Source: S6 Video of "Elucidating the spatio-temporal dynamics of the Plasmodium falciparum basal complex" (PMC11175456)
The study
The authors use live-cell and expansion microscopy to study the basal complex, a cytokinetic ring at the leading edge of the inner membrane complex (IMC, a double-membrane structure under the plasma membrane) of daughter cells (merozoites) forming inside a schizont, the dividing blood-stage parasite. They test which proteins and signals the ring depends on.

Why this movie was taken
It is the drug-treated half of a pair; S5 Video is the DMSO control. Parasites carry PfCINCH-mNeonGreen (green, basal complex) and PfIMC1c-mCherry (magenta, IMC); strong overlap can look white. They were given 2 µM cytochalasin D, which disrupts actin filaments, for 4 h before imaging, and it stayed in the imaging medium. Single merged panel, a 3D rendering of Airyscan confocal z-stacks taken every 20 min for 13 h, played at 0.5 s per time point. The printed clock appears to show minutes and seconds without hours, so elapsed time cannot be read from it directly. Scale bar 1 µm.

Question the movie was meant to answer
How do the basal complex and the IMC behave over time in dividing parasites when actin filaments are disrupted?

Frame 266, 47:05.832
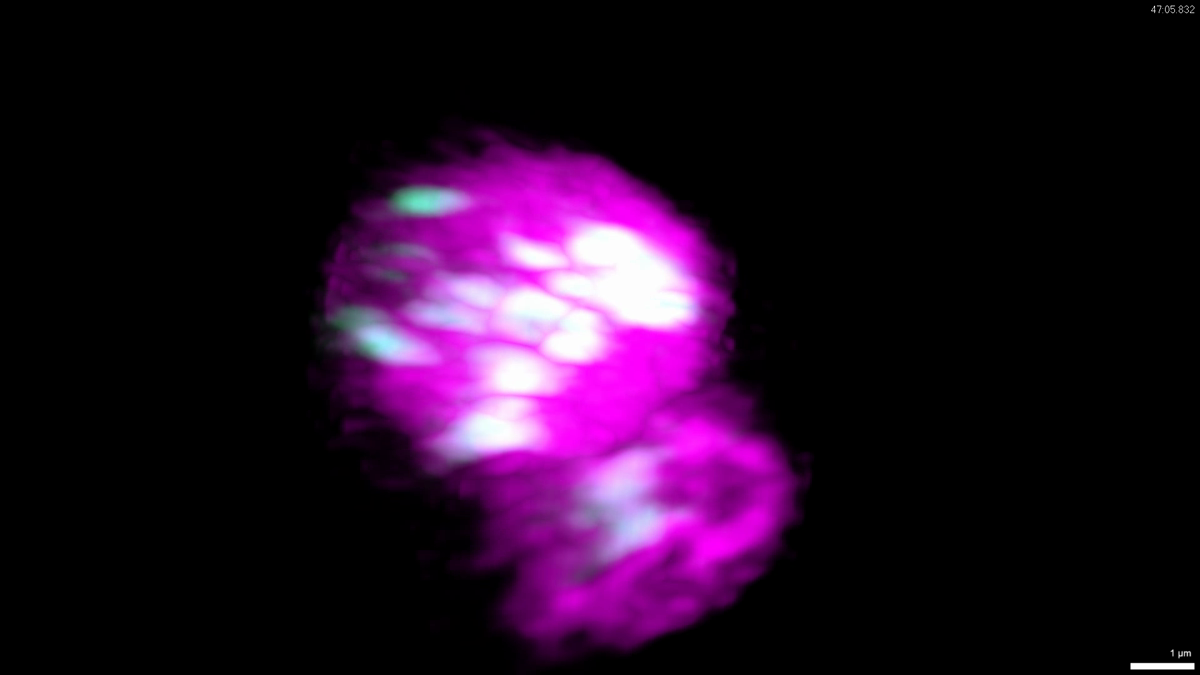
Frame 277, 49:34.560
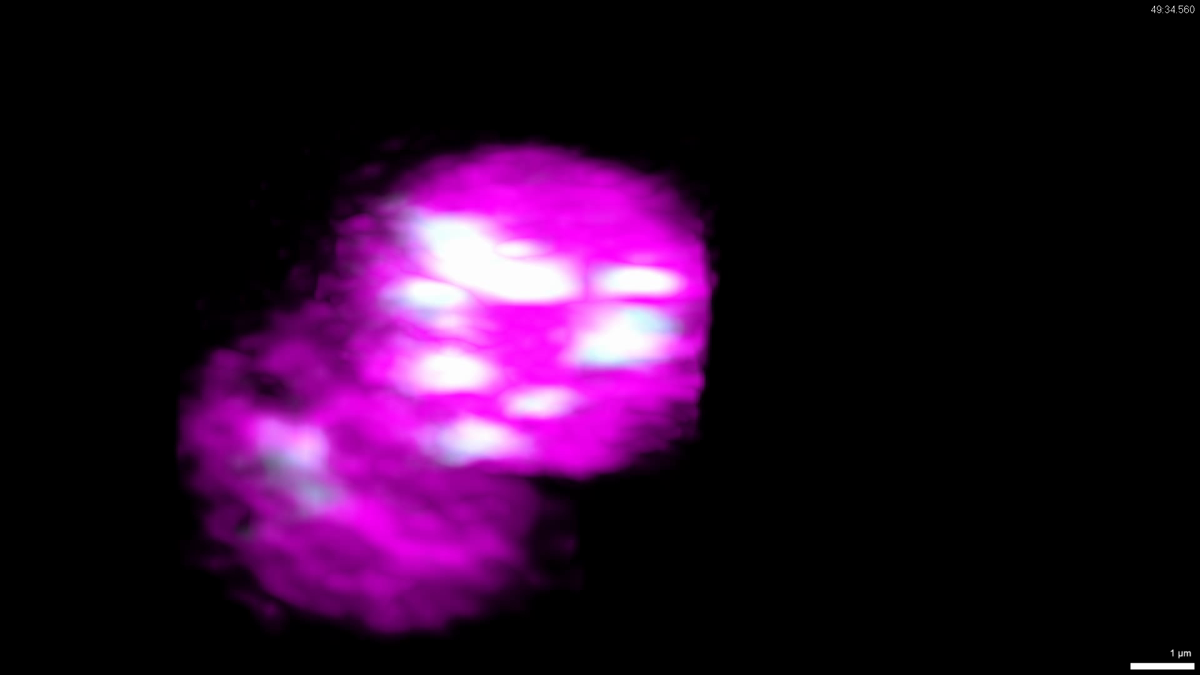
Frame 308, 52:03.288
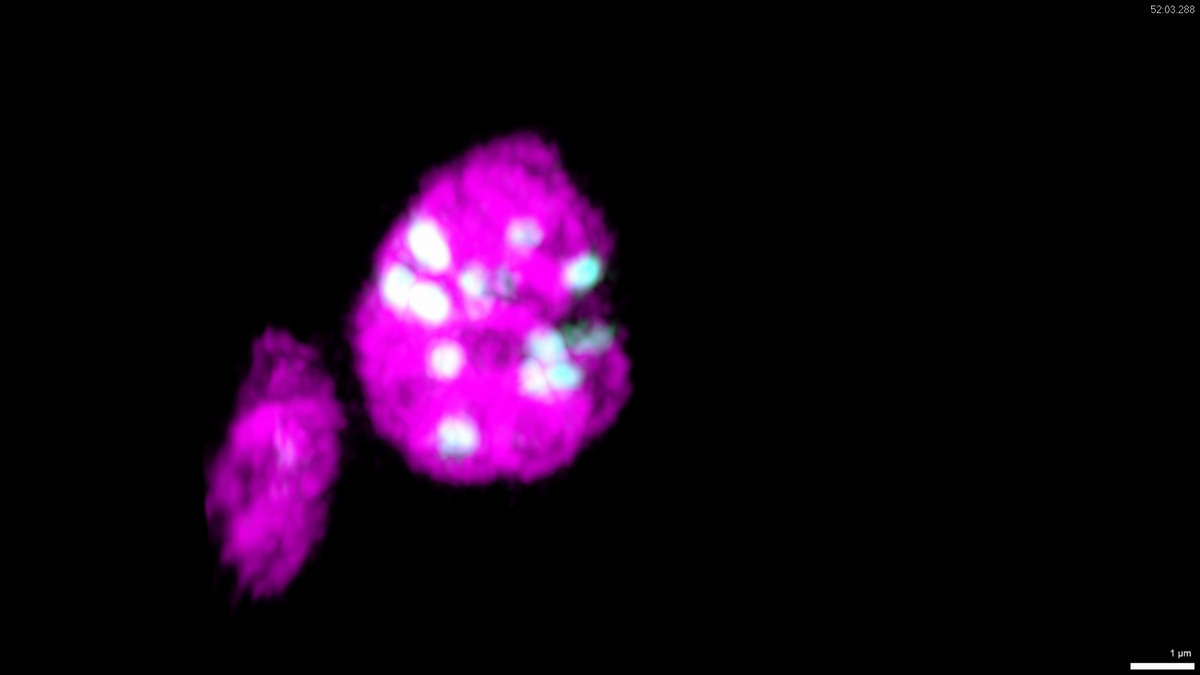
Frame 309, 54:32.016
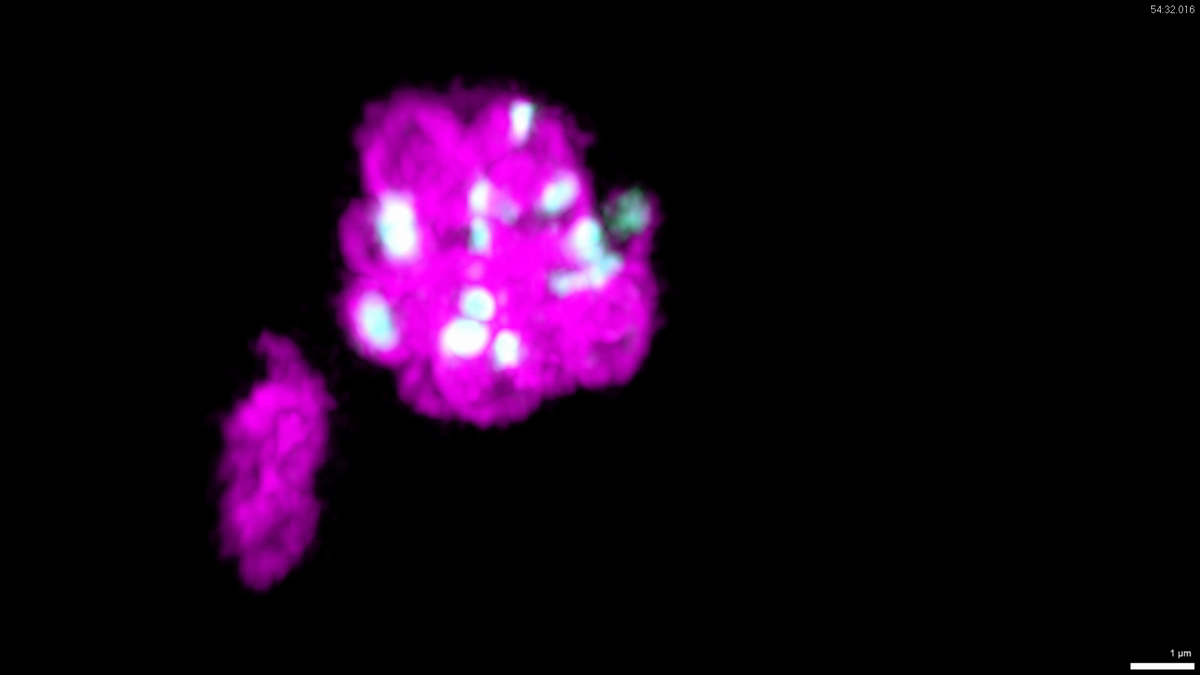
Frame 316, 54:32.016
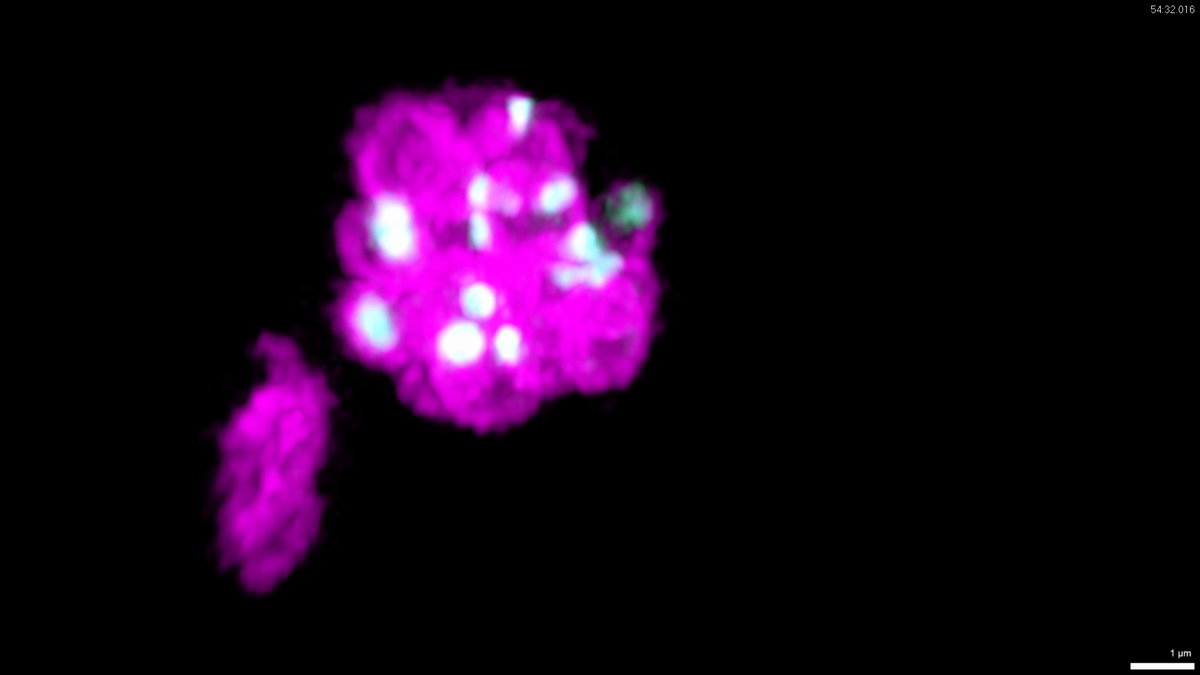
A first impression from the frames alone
More PfCINCH bodies than PfIMC1c lobes, unevenly distributed, when the cluster abruptly becomes lobed. Between 52:03 and 54:32 the smooth PfIMC1c mass becomes a handful of rounded lobes within one time step, with the view hardly changed. About a dozen compact PfCINCH bodies are visible: some crowd together in or between lobes, while the upper-left lobe shows none. Wholly separated merozoites should each have one basal end, so some lobes may be daughters still joined or overlapping. It is established that parasites lacking actin-1 leave conjoined merozoites. Inference: ring contraction may be completed here while final separation is impaired. The sudden lobing could also be rounding or vacuole loosening before egress. Projection overlap and uneven PfCINCH loss are alternatives.

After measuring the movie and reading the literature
Late lobing of treated schizonts also in controls
In its last time point one drug-treated parasite turns from a smooth ball into a bunch of rounded lobes, but all three untreated parasites I could compare also end lobed, so this is probably ordinary loosening of finished daughter cells and not evidence that the drug left them joined.

Whether daughters stay joined cannot be tested in this movie: there is no plasma membrane marker, nuclear stain or 3D data, and the recording stops at the lobed stage. What can be tested is whether the lobing needs the drug.

At the end of a malaria schizont's life each daughter merozoite has a closed basal ring. In one cytochalasin D-treated schizont the IMC outline turns lobed in one 20-min step: area 18.4 to 21.4 µm2, solidity 0.960 to 0.938, indentations 1 to 4-6. Its neighbour shrinks, so it is not a zoom. The PfCINCH bodies do not multiply; most settings give 11-15 before and 14-16 after, and they spread apart.

The claimed excess of bodies over lobes is not established. Filtering shows about nine or ten edge profiles, by eye, and a saturated centre where more may hide. A lobe without a visible body is expected when basal ends face inward.

All three DMSO schizonts also end lobed. In S5 and S7 indentations rise from 2 to 7 and from 4 to 8 over the last two steps. In s020, DMSO by Fig 9A although its description says BAPTA-AM, the change is sudden and obvious by eye, but merged neighbours defeat the measure. The one jasplakinolide and one BAPTA-AM schizont do not visibly lobe, though the latter scores 5-8 indentations throughout, so the measure alone is not specific.

I therefore favour ordinary loosening of finished daughters shortly before release (about 72%). The nearest published event is the 'flower' form of untreated schizonts, blocked by BAPTA-AM. The match is imperfect: that form lasts about 7 min, while S5 and S7 look lobed at two points 20 min apart. The treated neighbour does not lobe, and only one treated schizont was available. Egress after the last frame is inference.

Joined daughters remain a fair concern. Actin-1 knockout produces them, and a treated smear in S7A Fig shows a clump around pigment that could be unseparated cells. The paper discusses the knockout, and S7C shows separate MSP1-bound daughters with a collapsed apicoplast. This movie adds no evidence either way.

Fig 7A ends its treated row one time point before the lobing, while its DMSO row ends lobed, so the figure alone could suggest a difference that the movies do not show.

Verdict: a real, probably ordinary late event; the apparent mismatch is best explained by projection.

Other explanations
1. Conjoined daughters from actin loss as the cause of the pattern: about 8%. For: actin-1 knockout gives conjoined merozoites in ~50% of E64-held schizonts; apicoplasts collapse under cytochalasin D, and one treated smear in S7A Fig shows a clump around pigment, which may be unseparated daughters or a schizont. Against: 3 of 3 DMSO schizonts also end lobed; the mismatch is not established; MSP1 outlines separate daughters in the treated examples of S7C. Coexistence of a few joined daughters is not excluded.
2. Projection and saturation making lobes look few and bodies uneven: about 85% as the reason for the apparent mismatch (a separate question from the lobing). It is not the cause of the lobing, since area and solidity change at four thresholds while the neighbour shrinks.
3. Uneven PfCINCH loss: about 5% for the empty-looking lobe. Against: count and total green do not fall.
4. Damage or dying cell: about 8%. Against: DMSO cells do the same, though light damage could affect those too; no viability marker.
5. Rotation or tumbling of the schizont showing a bumpier face: about 10%. The PfCINCH dots do change arrangement at the step. Against: the neighbour and the camera are nearly unchanged.

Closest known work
Nearest: PMC3564835 (opened, passages): untreated schizonts turn into a 'flower' form before egress, 6.8 ± 0.6 min, blocked by BAPTA-AM. Same: sudden late shape change, and none with BAPTA-AM here. Differs: light microscopy, no IMC label, no actin drug, shorter than the lobed phase in S5 and S7. What is left as new: only that a similar shape change occurs in one schizont under cytochalasin D with the IMC labelled, an expected result because actin loss does not block egress.
PMC5557482 (opened, passages): actin-1 knockout, conjoined merozoites, normal explosive egress. Same: loss of actin function. Differs: joining shown after egress, which this movie lacks.
PMC6688858 (opened, passages): Formin-2 and actin in cytokinesis and apicoplast inheritance; states egress does not require actin dynamics.
PMC11731718 (opened, passages): vacuole rounding-up precedes egress; no IMC view.
PMC13183284 (opened, passages): vacuole membrane ruptures before the red cell membrane; a possible cause of loosening.

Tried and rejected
Needed tests. Run: the same outline measure on every movie, which supports S5 and S7, is uninformative for s020 and S8 (merged or clipped masks), and is not specific to lobes in s021. An earlier attempt returned no output. Zoom: rejected, neighbour shrinks. Threshold choice: rejected for area and solidity. New PfCINCH bodies: rejected, 14 to 14-15 at middle settings. Withdrawn from my first draft: that DMSO S7 lobes in one step (it builds over two), and that the match to the 7-min flower form is close. Solidity in S5 does not fall (0.937 to 0.944), so its repeat rests on indentations and the pictures. Scale bars in S7, S8, s020 and s021 give implausible areas (77-170 µm2), so only relative values are used. Not possible: daughters, nuclei and bodies per daughter in 3D; egress after the final frame.

